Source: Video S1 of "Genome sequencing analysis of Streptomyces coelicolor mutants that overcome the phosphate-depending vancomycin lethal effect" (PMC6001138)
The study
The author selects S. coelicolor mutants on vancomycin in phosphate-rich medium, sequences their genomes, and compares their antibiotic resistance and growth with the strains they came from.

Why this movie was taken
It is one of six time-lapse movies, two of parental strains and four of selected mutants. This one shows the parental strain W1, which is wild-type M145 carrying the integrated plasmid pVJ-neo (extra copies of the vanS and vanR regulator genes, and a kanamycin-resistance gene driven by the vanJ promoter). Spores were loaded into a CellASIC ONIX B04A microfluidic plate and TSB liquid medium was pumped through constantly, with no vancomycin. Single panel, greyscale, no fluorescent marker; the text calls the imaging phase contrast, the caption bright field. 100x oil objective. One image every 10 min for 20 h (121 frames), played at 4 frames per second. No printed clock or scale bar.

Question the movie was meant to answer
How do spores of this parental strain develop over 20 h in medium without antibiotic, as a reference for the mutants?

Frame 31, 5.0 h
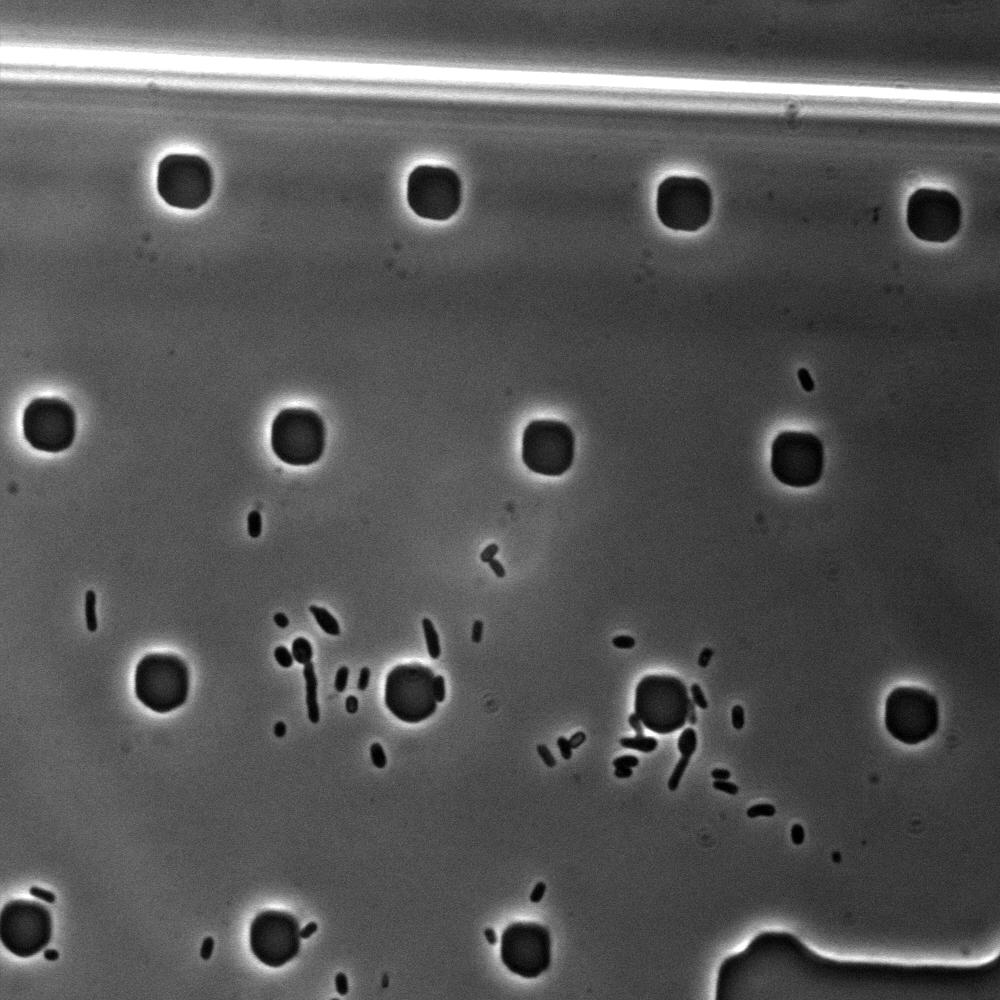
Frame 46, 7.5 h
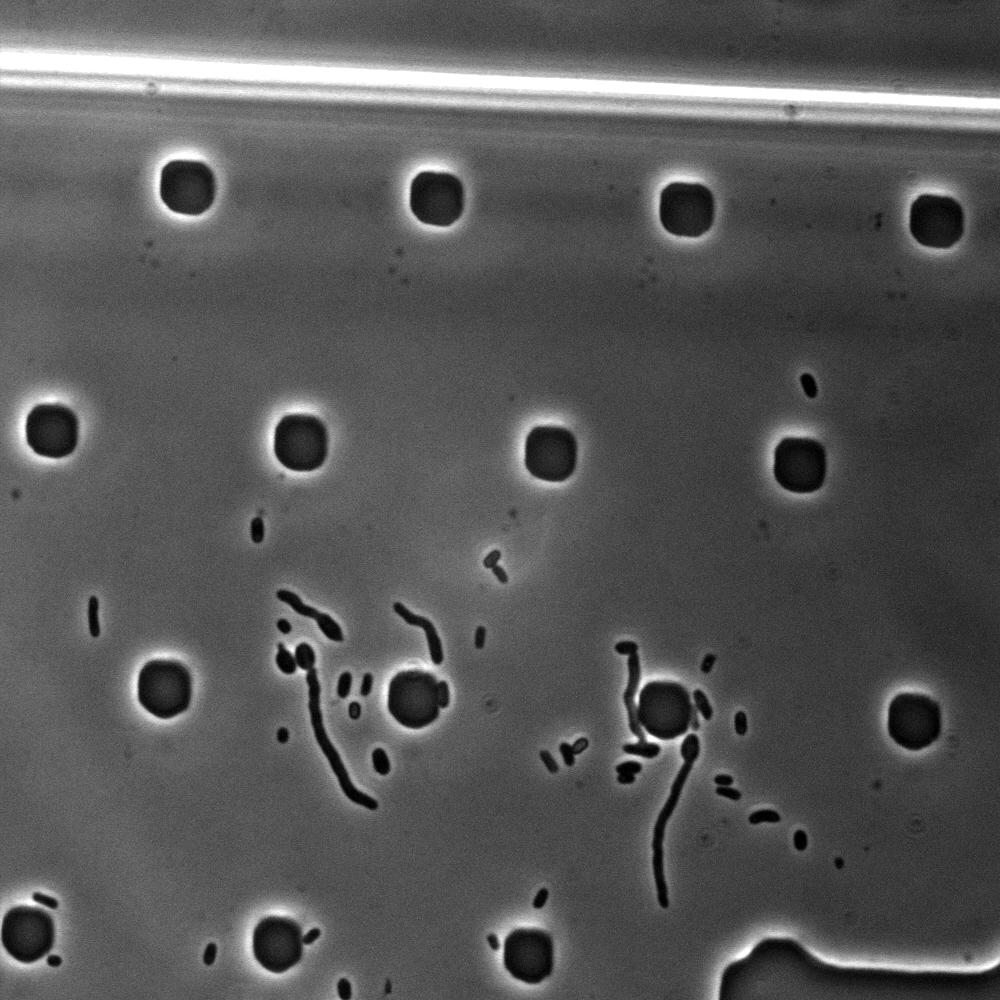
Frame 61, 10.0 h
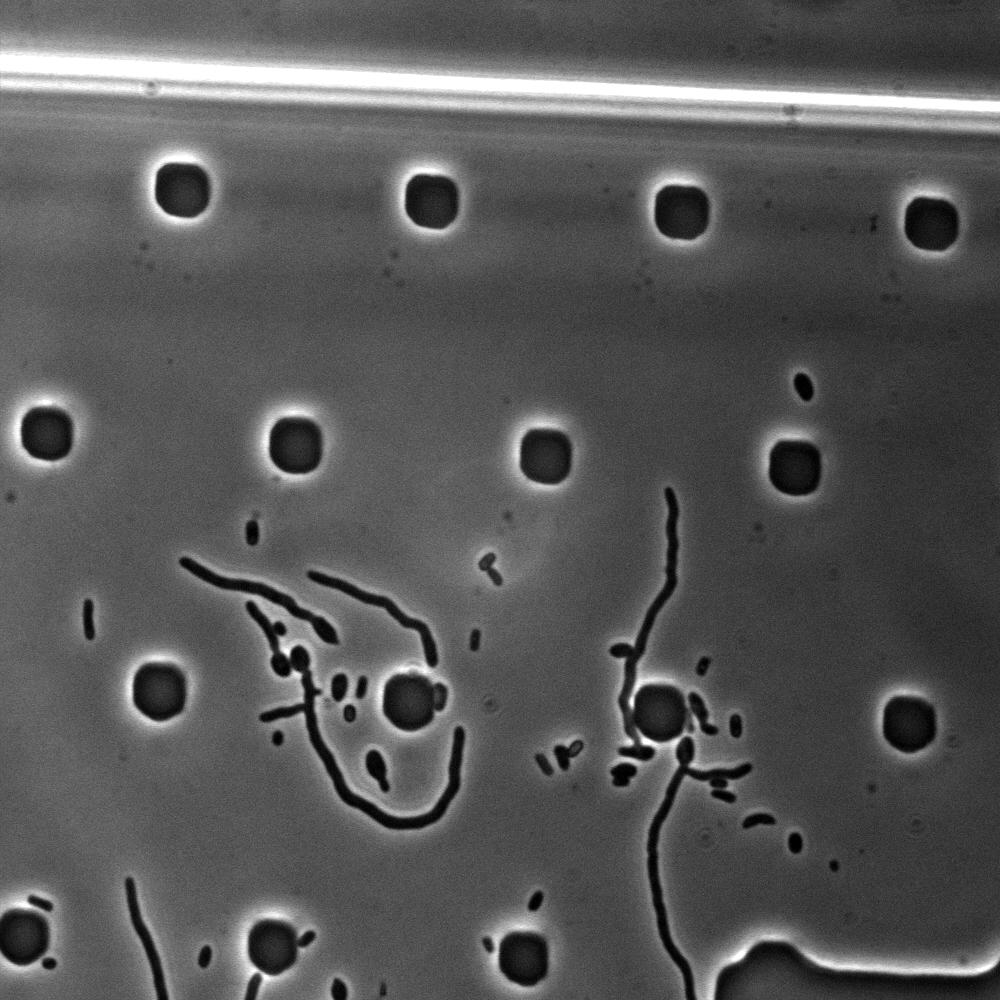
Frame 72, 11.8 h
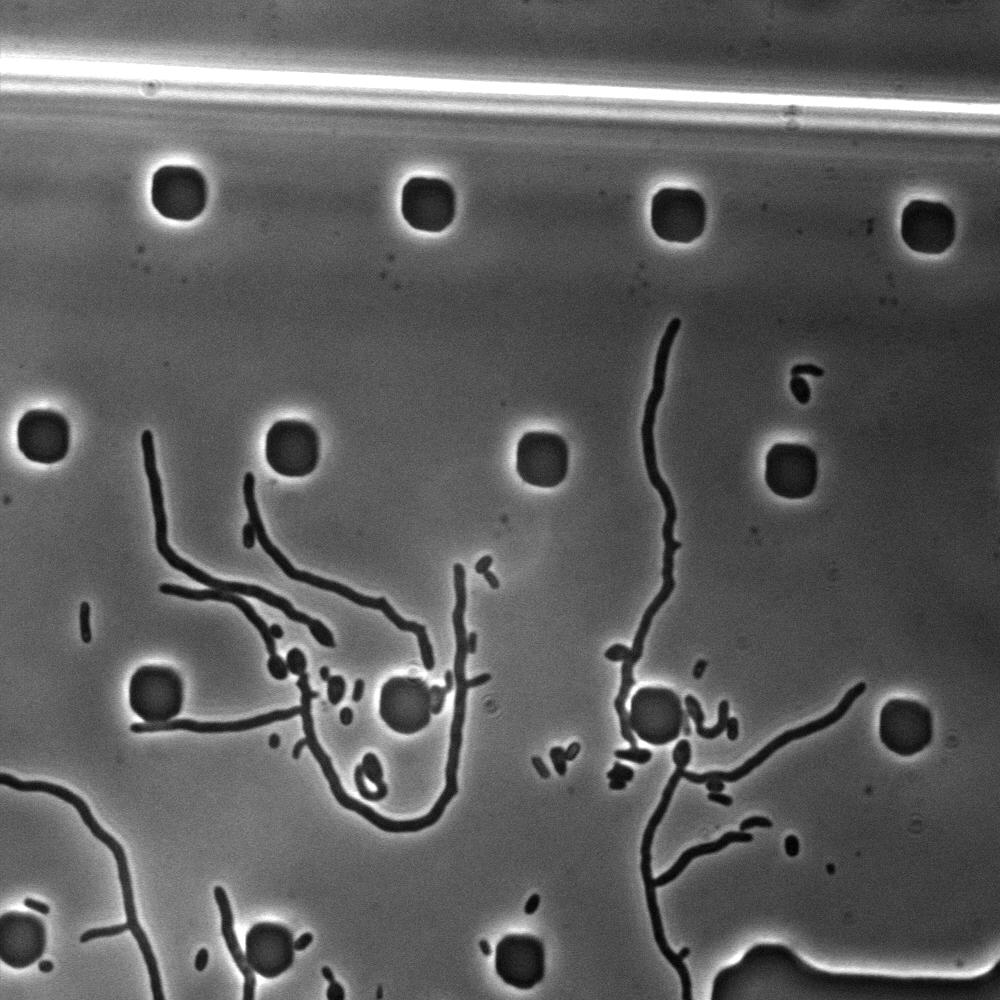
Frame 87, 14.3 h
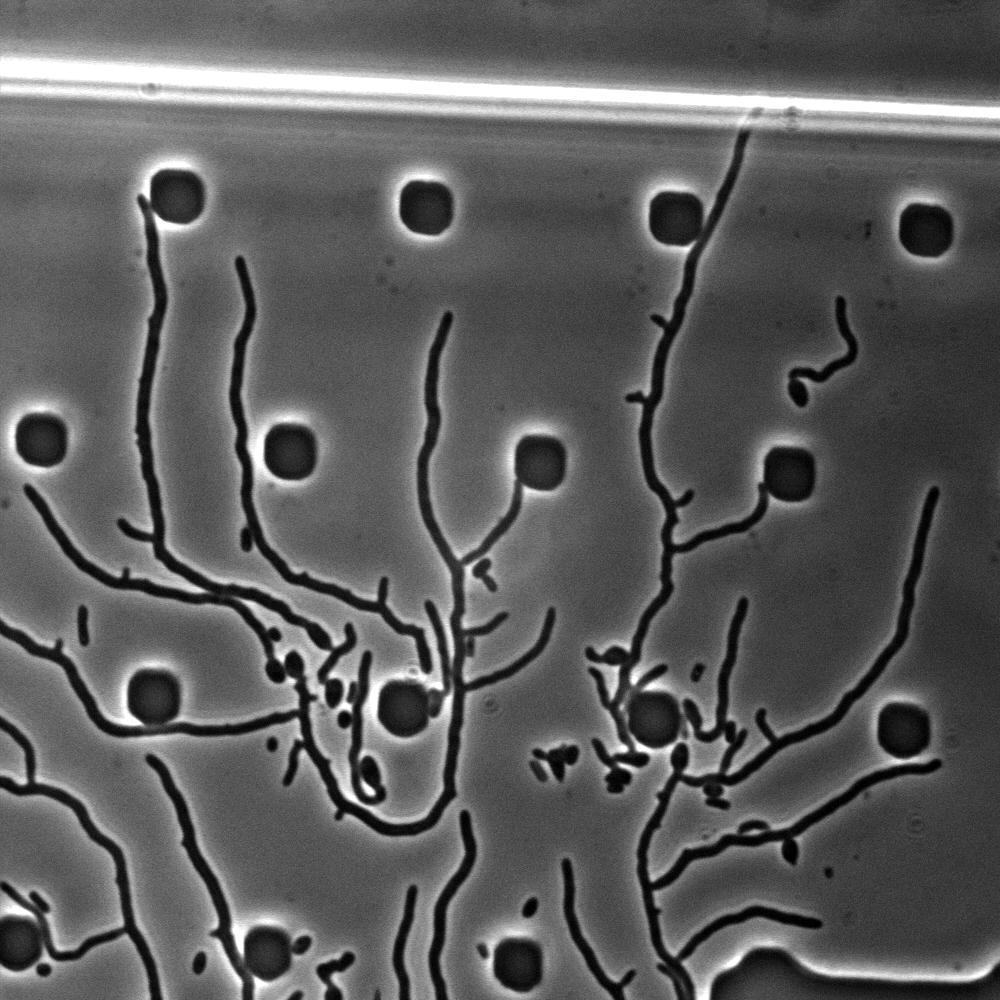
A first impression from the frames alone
Separate tips turn toward the chamber step within a few hours of each other, after starting in different directions. Seen: early tubes point in different directions. The first germling and second germling grow away from the step, while the tapering and central-pillar spores grow sideways. The first germling then makes a U-turn in open space (about 7.5-10 h). The tapering spore's tip turns sharply stepward at about 10.2-10.8 h, the central-pillar spore's tip at about 10.8-11.8 h, and the side branch past the left-hand pillar at about 12-13 h. Most later tips run the same way. The loop has no pillar at its bend, so simple deflection does not explain it. Inference: tips may respond to a field-wide cue such as flow, oxygen or nutrient depletion, or a product of the hyphae below. Counterexamples are the second germling's main tube, which leaves away from the step before 9.5 h, and a hypha from below that veers sideways at about 11-12 h. The central-pillar tip also turns beside an ungerminated spore, so contact could explain that one turn.

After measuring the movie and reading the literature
Bacterial filament tips turn onto one shared heading
In two of six movies, both of parent strains of Streptomyces, most filaments that began growing in other directions bent as they grew towards the same side of the flow chamber (16 of 18 and 11 of 12), for a reason these movies cannot show.

What is missing comes first: flow direction, a flow-off or reversed run, a gradient map and a view outside the field. None is available in these files, so no cause is tested.

Streptomyces filaments lengthen at their tips (established knowledge). The first reader saw several W1 tips swing toward the chamber step from different starts. The pixels support that. Drift is small and each path stays where it was laid, so the bends were made by growth. Of 18 W1 hyphae starting well off that heading, 16 end closer to it; overall 16 of 29 start and 25 of 29 end within 60 degrees. New growth has no shared heading at 6-9 h (R=0.15) and a strong one at 12-15 h (R=0.71). The loop and the tapering spore turn in open space. The central-pillar tip turns beside a spore and the side branch after a pillar, so those two are weaker. The second germling's main tube never turns up.

The other parent, W2, repeats it: 11 of 12 off-axis hyphae, though its preferred angle is 36 degrees from that of W1 and several hyphae turn the other way. The remaining four movies are not clear: L5 changes little, L2 and L1 are weak or sparse, and L4 turns away from its own colony. So the claim covers two of six movies, one field each.

Two explanations are close. A field-wide cue, through flow or a gradient, fits the turning in W1 and W2 better than the direction away from visible mycelium does. However, the headings themselves fit away-from-mycelium just as well, in all six movies (mean cosine 0.65-0.73), and mycelium below the field is out of sight. Flow could also bend tips passively: strands beyond the step wave with free ends up, and spores sit on the lower sides of L5 pillars, but the six pillar counts disagree.

The passages of the paper that were read use the movies only to say that L2 and L4 grow aberrantly, with lower tip elongation and growth rates, and give 2 psi flow without direction. Fig. 4 and Additional file 1 show nothing of this; Figs 1-3 were judged from captions. The nearest opened paper shows fungal hyphae turning in a flow device. A Streptomyces model assumes unbiased turning, and a chip study describes random spread. What is left as new is the shared turn in a bacterium, cause unknown.

Pooled vectors are not independent, and the direction was chosen after looking. Reversing flow midway with sparse spores would decide.

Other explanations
1. Growth away from crowded mycelium (self-made depletion or waste), about 38%. For: heading fits it in all six movies (mean cosine 0.65-0.73); turning fits it in L4 (gain 0.70, r=0.54-0.57), L5 (r=0.46-0.56) and modestly L2 (r=0.24-0.34); in W1 and W2 hyphae arrive from below the field. Against: it hardly predicts turning in W1 and W2, where the loop and arcs turn in a nearly empty field. Unseen biomass could account for that.
2. Passive bending of the soft tip by flow (inside the best guess, not separable). For: beyond the step hyphae blur as if waving, free ends up; spores sit on lower faces of L5 pillars (4 of 4 counted), also 5 of 6 in L1, suggesting upward loading flow. Against: W1 gives 5 below and 8 above, L2 3 and 8, W2 2 and 2, L4 2 and 1; loading and perfusion need not agree.
3. Contact with pillar, spore or hypha, about 7% as a full account. It may explain the central-pillar tip, the side branch and a W2 tip at a pillar; not the loop or tapering spore.
4. Chance or natural curling, about 11%. The spindle spore inside the loop curls; few hyphae per field; direction chosen after looking.
5. Drift, focus or sweeping, about 2%: laid tracks stay fixed in W1.

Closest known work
Nearest opened: PMC11288418 (passages read). Aspergillus nidulans hyphae in a two-layer flow device change direction to stay in preferred nutrient or pH; polarity mutants elongate upstream on leaving the channel. Same: tips re-orient in a perfused chip. Differs: fungus, imposed layers, controlled flow. Left as new: a shared turn in a filamentous bacterium, seen in 2 of 6 movies, without known cause.
PMC3575473 (passages read): S. coelicolor model with random initial tip direction and unbiased random changes. Differs: no shared turning.
PMC10989842 (passages read): S. coelicolor in a chip; vegetative hyphae said to spread randomly in liquid, tips may grow toward each other to fuse. Differs: no shared heading.
Not opened, abstract only: PMC6274349 (filamentous E. coli aligned under shear flow), PMC2728830 (fungal hypha orientation review), PMC6727546 (automated Streptomyces analysis in chips).

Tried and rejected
First registration and first turning script returned no output and were rerun in lighter form. Flow direction from spores beside pillars: inconsistent (below/above: W1 5/8, W2 2/2, L1 5/1, L2 3/8, L4 2/1, L5 4/0), so no flow direction is claimed. Particle tracking of flow not attempted at 10 min spacing. Pillar deflection rejected for the loop by distance. Late W2 hyphae form a bundle that shifts sideways; they were not used by eye as evidence of steering, but the automatic vectors run to frame 96 and may include a few. A device flow map was searched for and not found. Not run: track-level random-walk null, other biomass scales.

